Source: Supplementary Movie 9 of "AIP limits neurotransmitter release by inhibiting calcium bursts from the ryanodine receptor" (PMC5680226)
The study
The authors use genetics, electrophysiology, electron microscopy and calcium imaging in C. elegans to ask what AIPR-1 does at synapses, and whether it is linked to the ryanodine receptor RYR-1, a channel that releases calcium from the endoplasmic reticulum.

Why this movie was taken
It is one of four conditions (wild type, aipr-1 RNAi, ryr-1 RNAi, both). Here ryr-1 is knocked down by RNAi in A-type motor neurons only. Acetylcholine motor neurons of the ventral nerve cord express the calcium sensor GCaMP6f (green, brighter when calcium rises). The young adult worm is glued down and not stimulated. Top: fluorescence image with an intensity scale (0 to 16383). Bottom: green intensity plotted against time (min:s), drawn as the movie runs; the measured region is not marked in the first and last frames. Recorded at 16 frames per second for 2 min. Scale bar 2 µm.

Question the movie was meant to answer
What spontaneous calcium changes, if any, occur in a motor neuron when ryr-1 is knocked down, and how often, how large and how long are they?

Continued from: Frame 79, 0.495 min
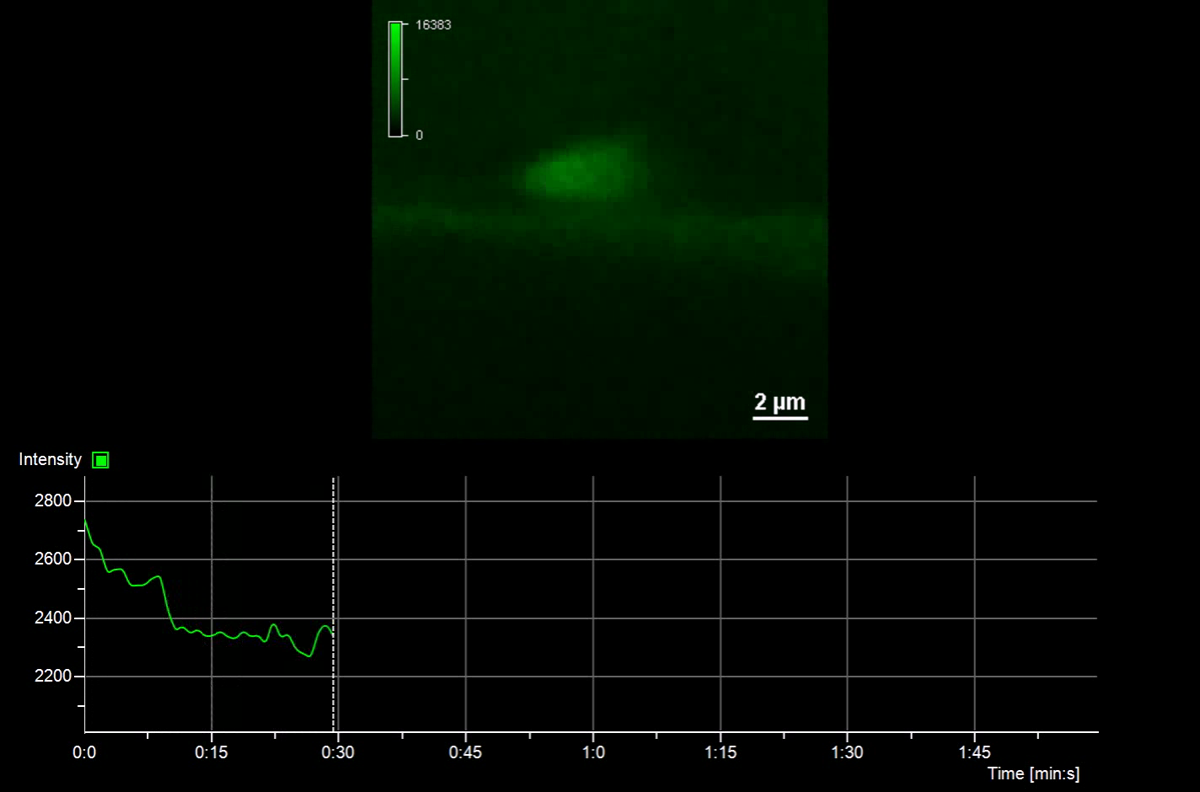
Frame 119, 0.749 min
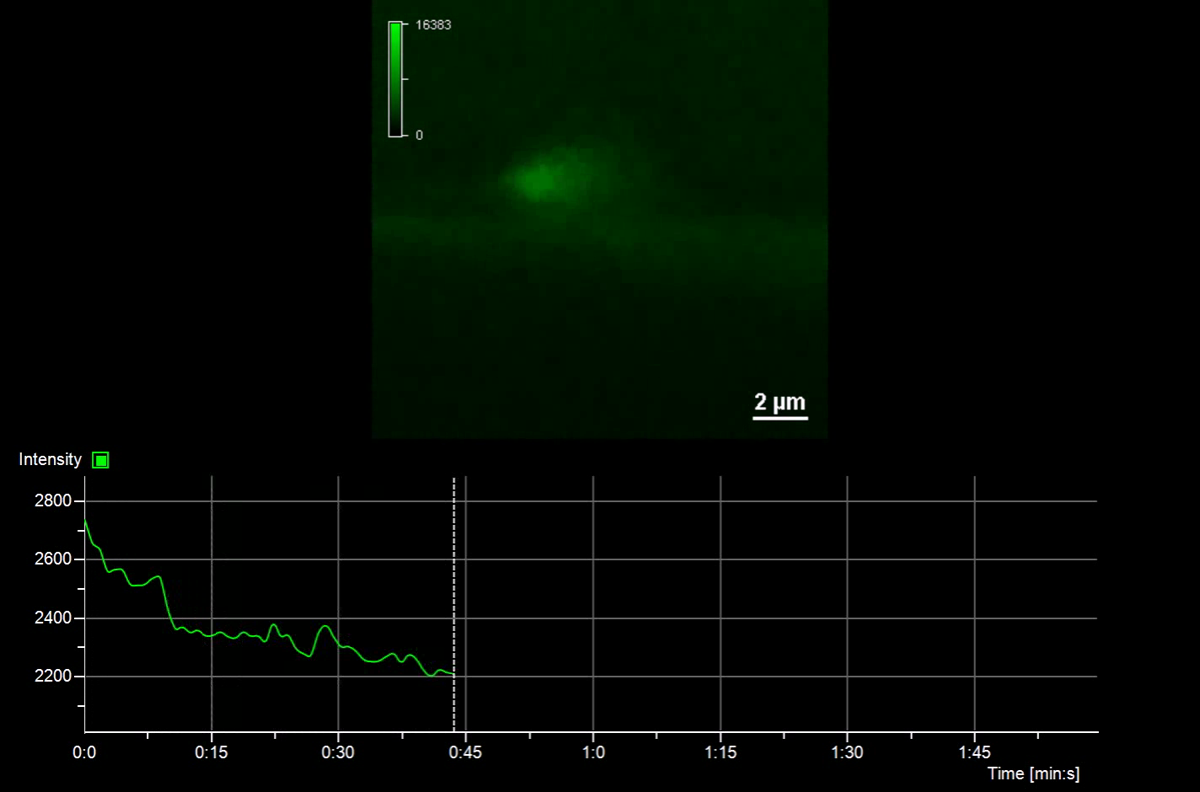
The motor neuron completes its second weak candidate rise but fires no clear calcium transient afterwards. GCaMP6f falls from the 28.5 s peak to about 2300 by 31 s (plot clock), then slides past its pre-rise low to about 2250 by 34 s. Calcium clearance could explain the first part, but the continuing fall blurs where any event ended. Two later bumps, near 36 and 38 s, reach only about 2275, roughly 1%, and do not count as events.

The worm's body first carries the soma about 1.8 µm along the cord, blunt end leading, then pulls it back some 2.5 µm between about 39 and 42 s. The signal drops to about 2200 during that reversal and stays there, some 19% below the start. The blunt half and cord blur while the tapered half stands out, so tilt and defocus, perhaps with bleaching, probably explain much of this drop. That bright half is not evidence of local calcium entry, since the trace does not rise with it.

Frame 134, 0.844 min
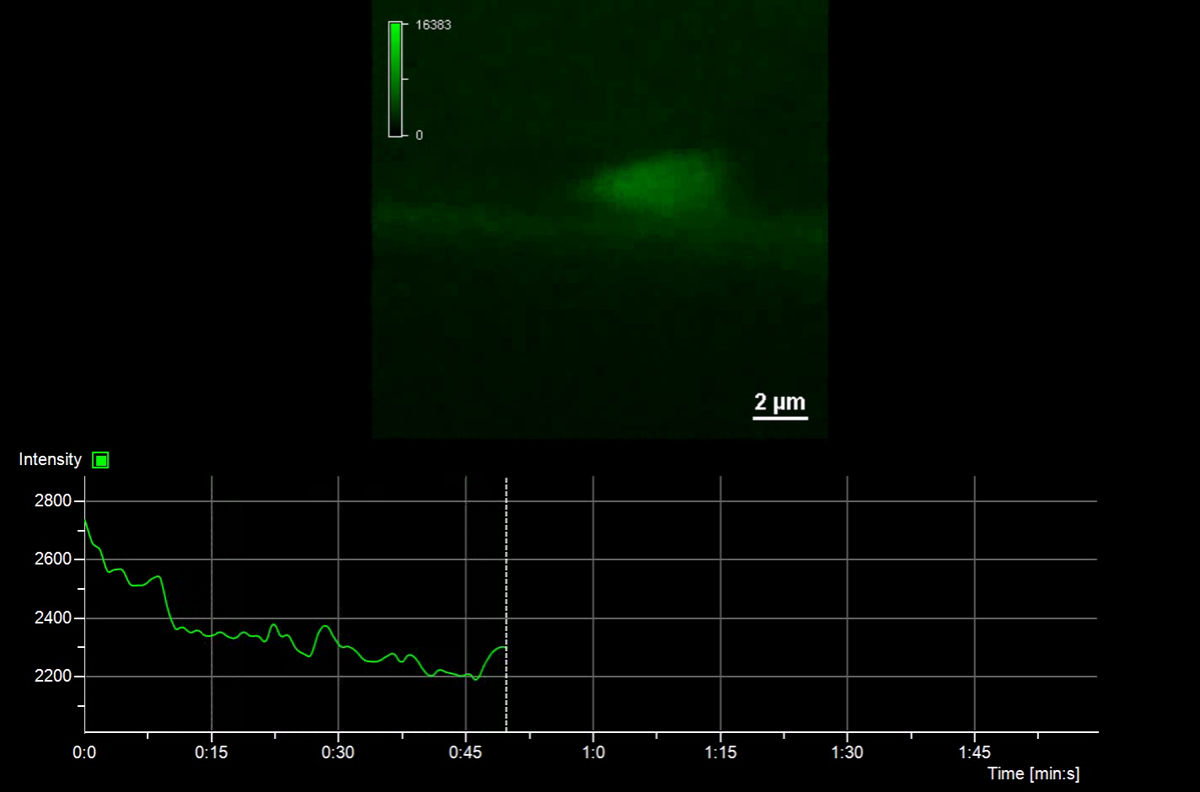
The worm's body swings the motor neuron back into focus, and its GCaMP6f signal recovers with it, so this rise is more likely movement than a spontaneous calcium transient. The signal stays near 2200 and dips to about 2190 at 46 s (plot clock), then climbs about 5% to 2300 and levels off by 49–50 s. Meanwhile the soma slides roughly 3 µm along the cord, blunt end leading, mostly between about 45 and 48 s.

The blunt half regains its outline and fluoresces evenly, and the cord sharpens too, which a calcium rise in this cell alone would not cause. This supports defocus as the cause of the preceding drop. A modest influx remains possible, because the rise continues after the soma has nearly stopped, but no decay has followed. Even with the soma well outlined, the signal stays some 16% below its start, so bleaching or slowly falling resting calcium probably contributes to the long decline. Neither can yet be tied to reduced RYR-1.

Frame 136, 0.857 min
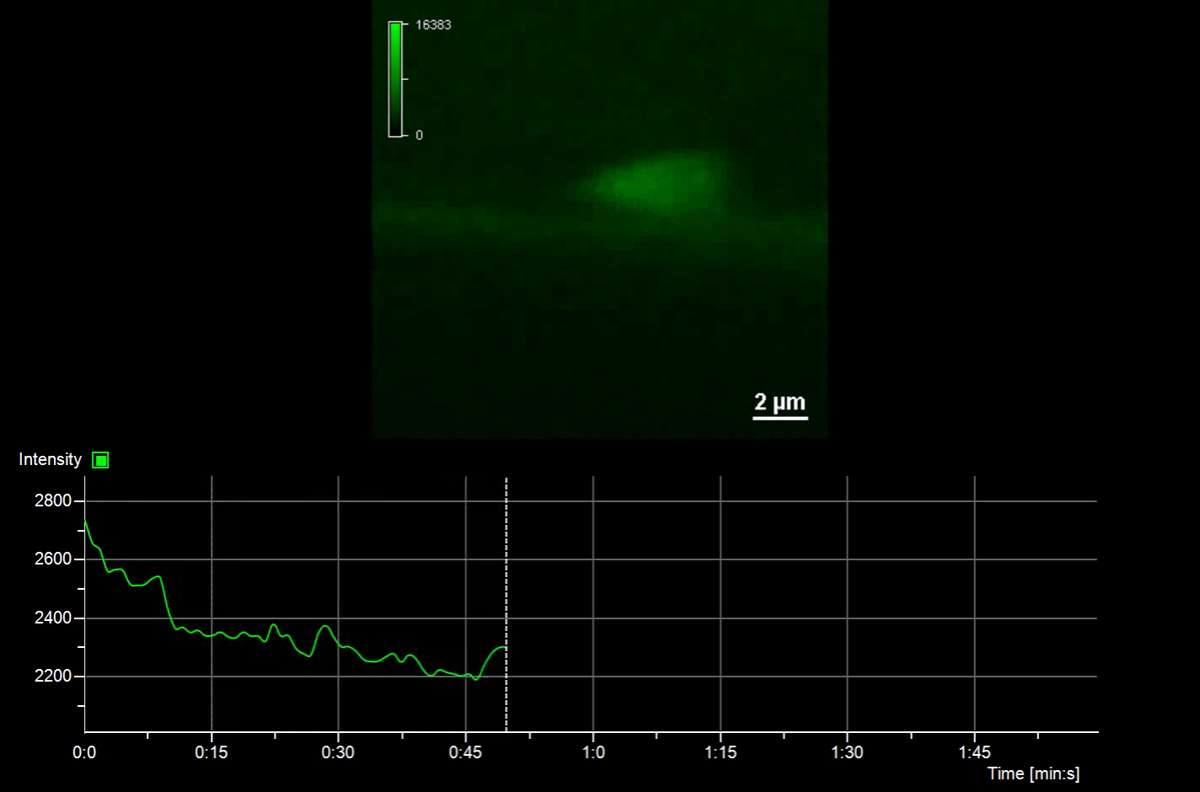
The motor neuron shows no new calcium change here, and little or no recorded time may have passed. The plot clock stays near 50 s, with GCaMP6f at about 2300. The soma keeps its position beside the cord, its outline and its even, moderate fluorescence.

This leaves the preceding 5% rise unresolved. A brief calcium influx should decay as pumps and exchangers clear it, whereas a return to focus should leave the signal raised while the worm's body stays in this position. Because the trace has not advanced, the level reading is not evidence of a sustained plateau, nor of RYR-1 loss silencing the cell.

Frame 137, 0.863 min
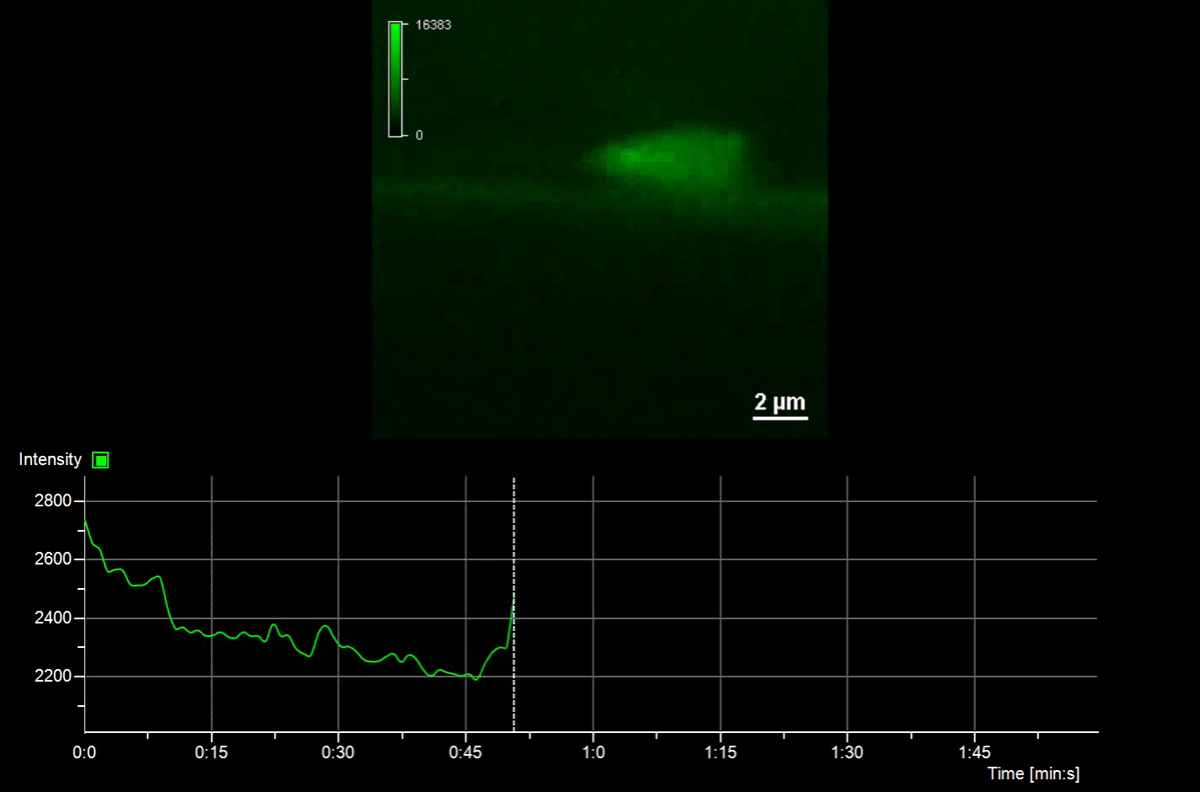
The motor neuron now shows its steepest GCaMP6f rise so far, its strongest candidate yet for a spontaneous calcium influx. In about a second (plot clock), the signal climbs from about 2300 to 2450, some 6–7%, above any level since about 10 s. The soma itself brightens by about 30% over its surroundings, nearly equally in its tapered and blunt halves. Rapid calcium entry, probably through voltage-gated channels with possible help from residual RYR-1, would fit this.

The worm's body also jerks soma and cord about 1 µm sideways together, so movement remains a confounder. The soma's edges sharpen and its blunt end reaches about 1 µm further while the tapered tip hardly shifts. The cord beyond the blunt end brightens by about 40%, whereas the cord beyond the tapered end does not. More tissue near the blunt end has therefore probably come into focus, which could account for part of the soma's gain. Other cholinergic neurites in that stretch could also be active. No peak or decay is visible yet, so the event's size and duration remain unknown.

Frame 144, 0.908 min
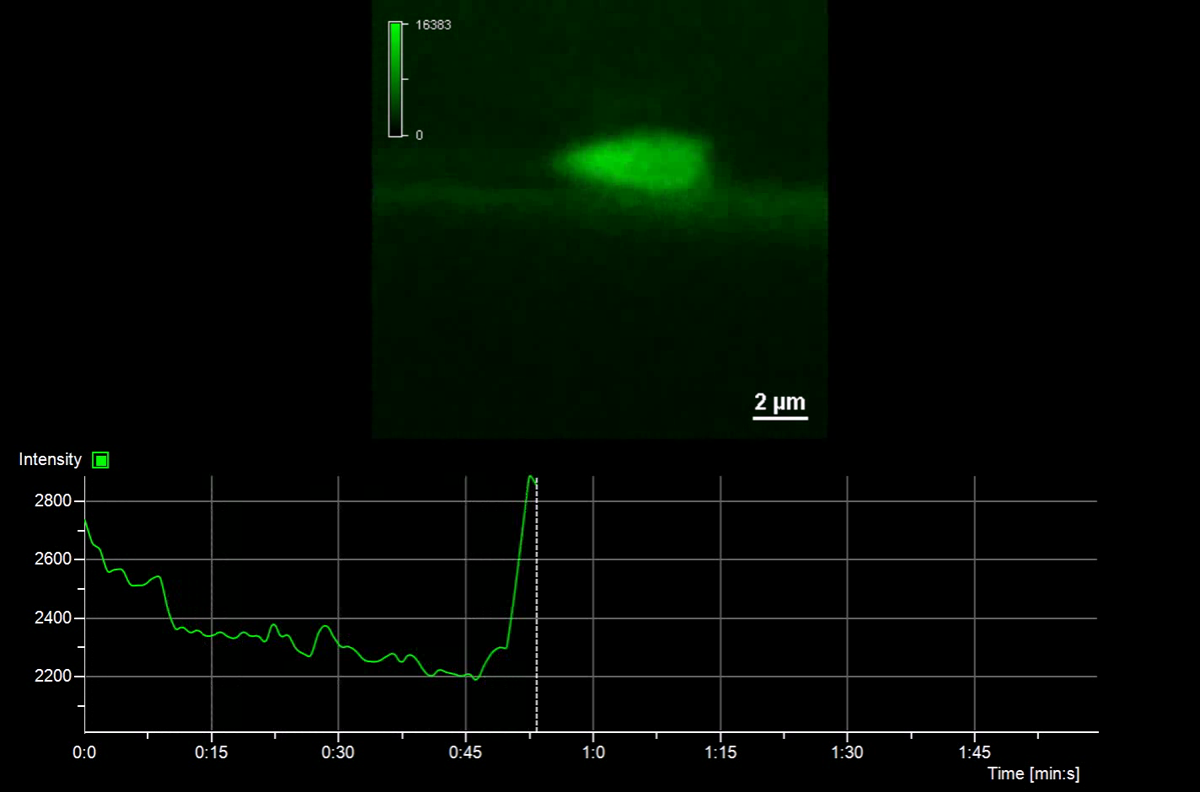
The motor neuron now fires its first convincing spontaneous calcium transient. GCaMP6f climbs from about 2300 to 2880 in roughly 2.5 s (plot clock), passing its starting level, then turns over near 53 s. That is about 25% of the plotted signal, but the measured area is mostly dim tissue. Over its surroundings, the soma's own fluorescence slightly more than doubles.

Both halves of the soma brighten together. After the sideways jerk, the outline stays about as large and sharp, yet the soma gains another 75% or so. The cord beyond the tapered end gains little, and the stretch beyond the blunt end only about a quarter more. Refocusing alone should not favour the soma so strongly, so calcium entry is the better explanation, although the soma also slides about 1.3 µm along the cord, tapered end leading. In other work GCaMP6f responds within a fraction of a second [PMC5138832], so the rise probably reflects sustained or repeated entry through voltage-gated channels, perhaps during prolonged depolarization.

The neuron can therefore still generate a large calcium event under ryr-1 RNAi, though residual RYR-1 may contribute. The downturn is too slight to judge clearance or duration.

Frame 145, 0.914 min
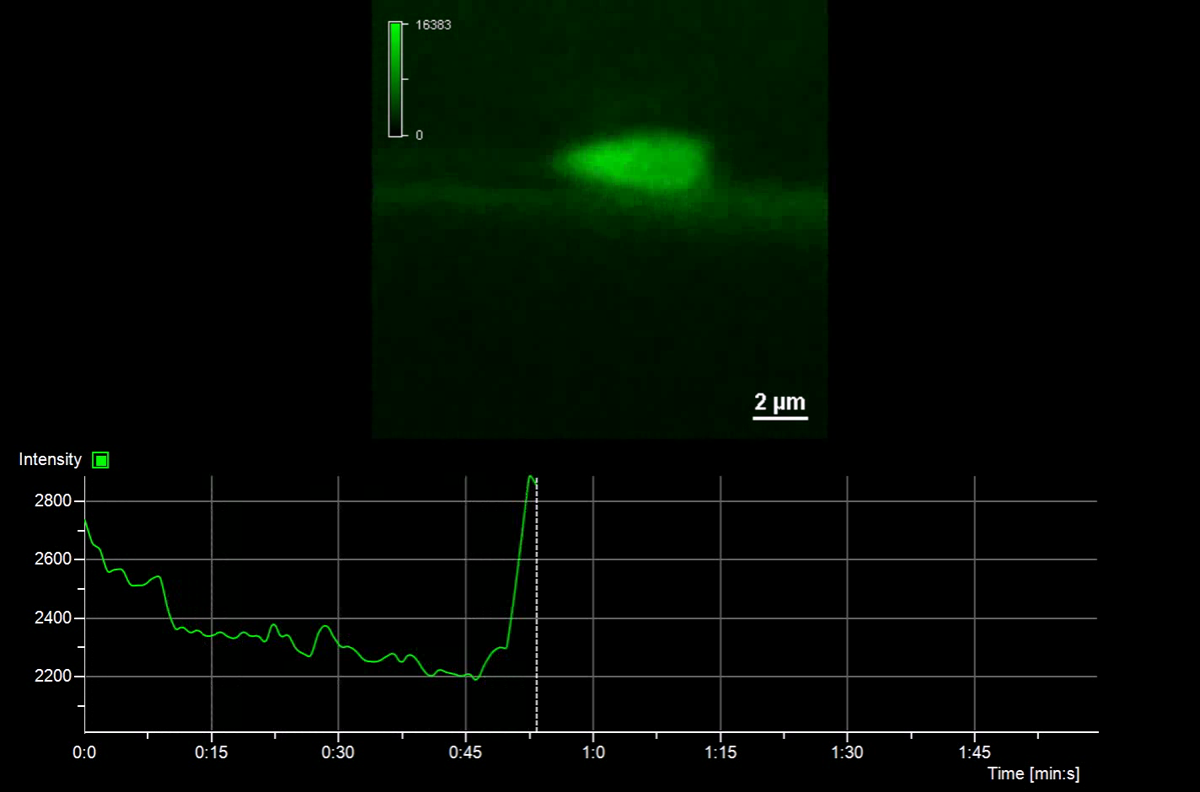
The motor neuron remains near the top of its calcium transient, with no measurable change. The plot clock stays near 53 s and the GCaMP6f trace still ends just below its 2880 peak, so little or no recorded time has passed. The soma keeps its position beside the cord and is still bright throughout. Its tapered half is slightly brighter than the blunt half, but any difference from the moment before is within flicker.

The cell's calcium is therefore probably still high, with entry and clearance close to balance at the turnover. Because the trace has not advanced, this is not evidence of a sustained plateau. The decay has yet to show how quickly pumps and exchangers clear the calcium, or whether the signal returns to its earlier level of about 2300, which would also help separate a transient from a lasting focus change. The event's duration, and any effect of reduced RYR-1 on it, remain unknown.

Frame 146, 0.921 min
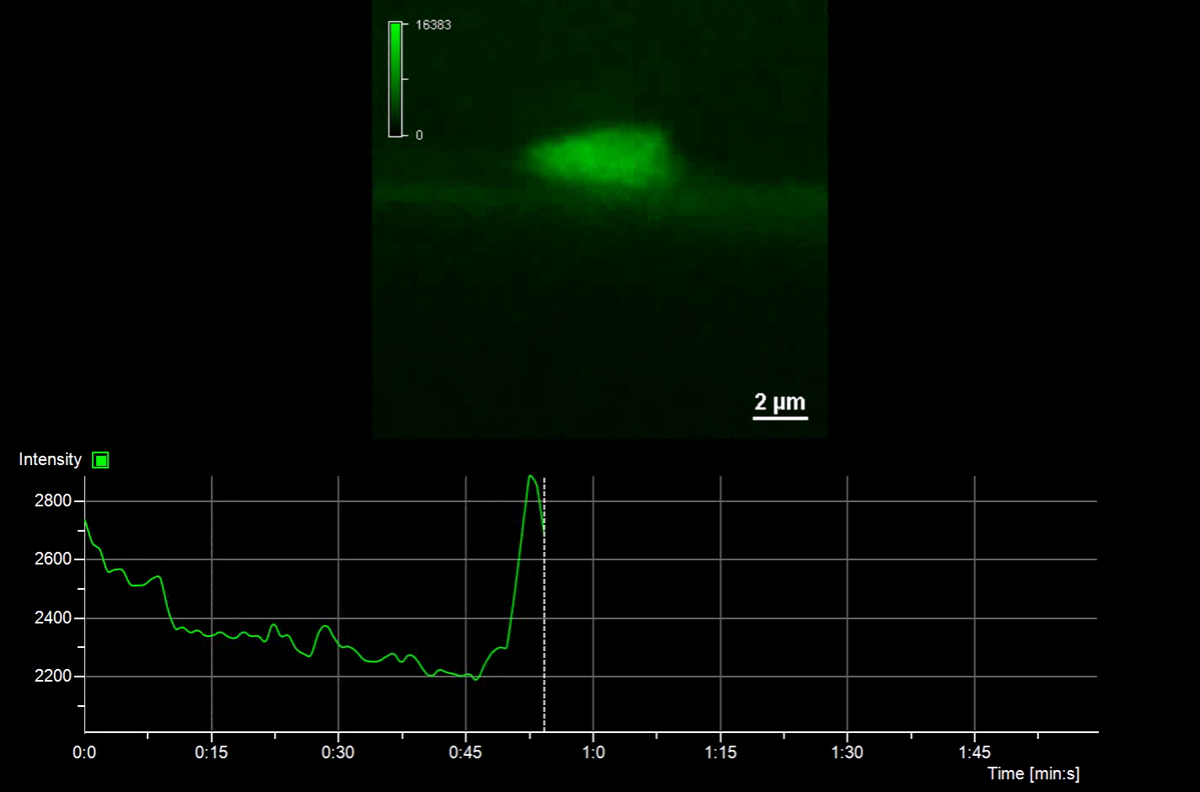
The motor neuron's calcium transient has now clearly entered its decay. GCaMP6f falls from the 2880 peak to about 2690 by 54 s (plot clock), giving back roughly a third of its rise in under 2 s, slowly at the turnover and then steeply. The whole soma dims rather than one part. Calcium entry has probably dropped below the rate at which pumps and exchangers remove it, perhaps because the cell is repolarizing and its voltage-gated channels are closing.

Movement could account for part of the fall. The worm's body carries the soma about 1.2 µm along the cord, tapered end leading, and slightly away from the cord, while the blunt end and cord blur. Some loss of focus may therefore steepen the decline, so its slope is not yet a clean measure of clearance. The signal is still well above its earlier level of about 2300, so the event's full duration, and whether reduced RYR-1 alters it, remain open.

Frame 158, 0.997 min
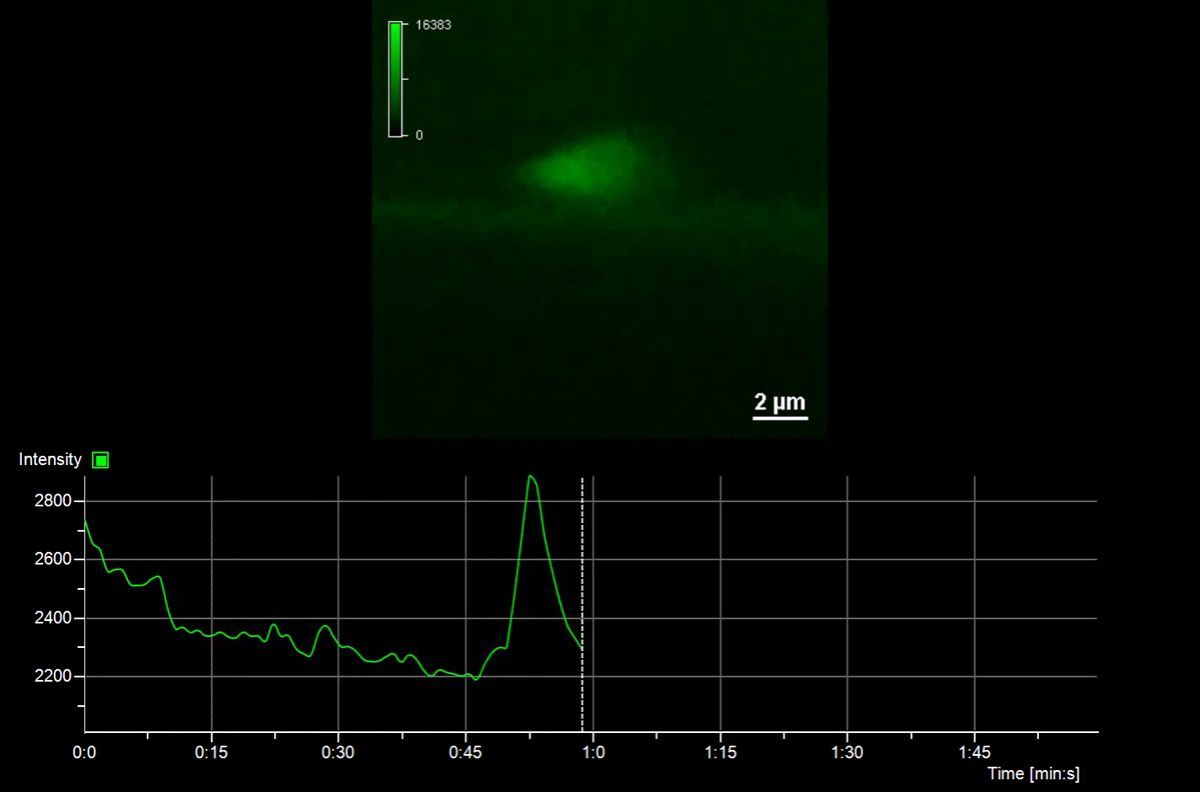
The motor neuron now clears most of its calcium transient, with GCaMP6f falling from about 2690 to 2290 by 59 s (plot clock). This is the level from which the steep rise began. The signal halves its rise about 2.5 s after the peak, and the event lasts roughly 4 s at half height, or 4–5 s for the soma alone. The fall is fast, then slows, as expected when calcium entry has stopped or dropped sharply and pumps and exchangers remove what remains, although GCaMP6f's own kinetics also shape the decay.

The soma's clearance is not finished, because its fluorescence over its surroundings is still about 20% above its level just before the rise. The plotted signal is back sooner because the wide measured area also includes the cord and tissue, which have dimmed. The whole soma fades, its blunt half slightly more, as the worm's body shifts soma and cord more than 0.5 µm sideways and that half blurs, so defocus probably steepens the late decline. The return argues against a lasting focus change as the cause of the peak. How RYR-1 loss alters such an event needs comparison with wild type.

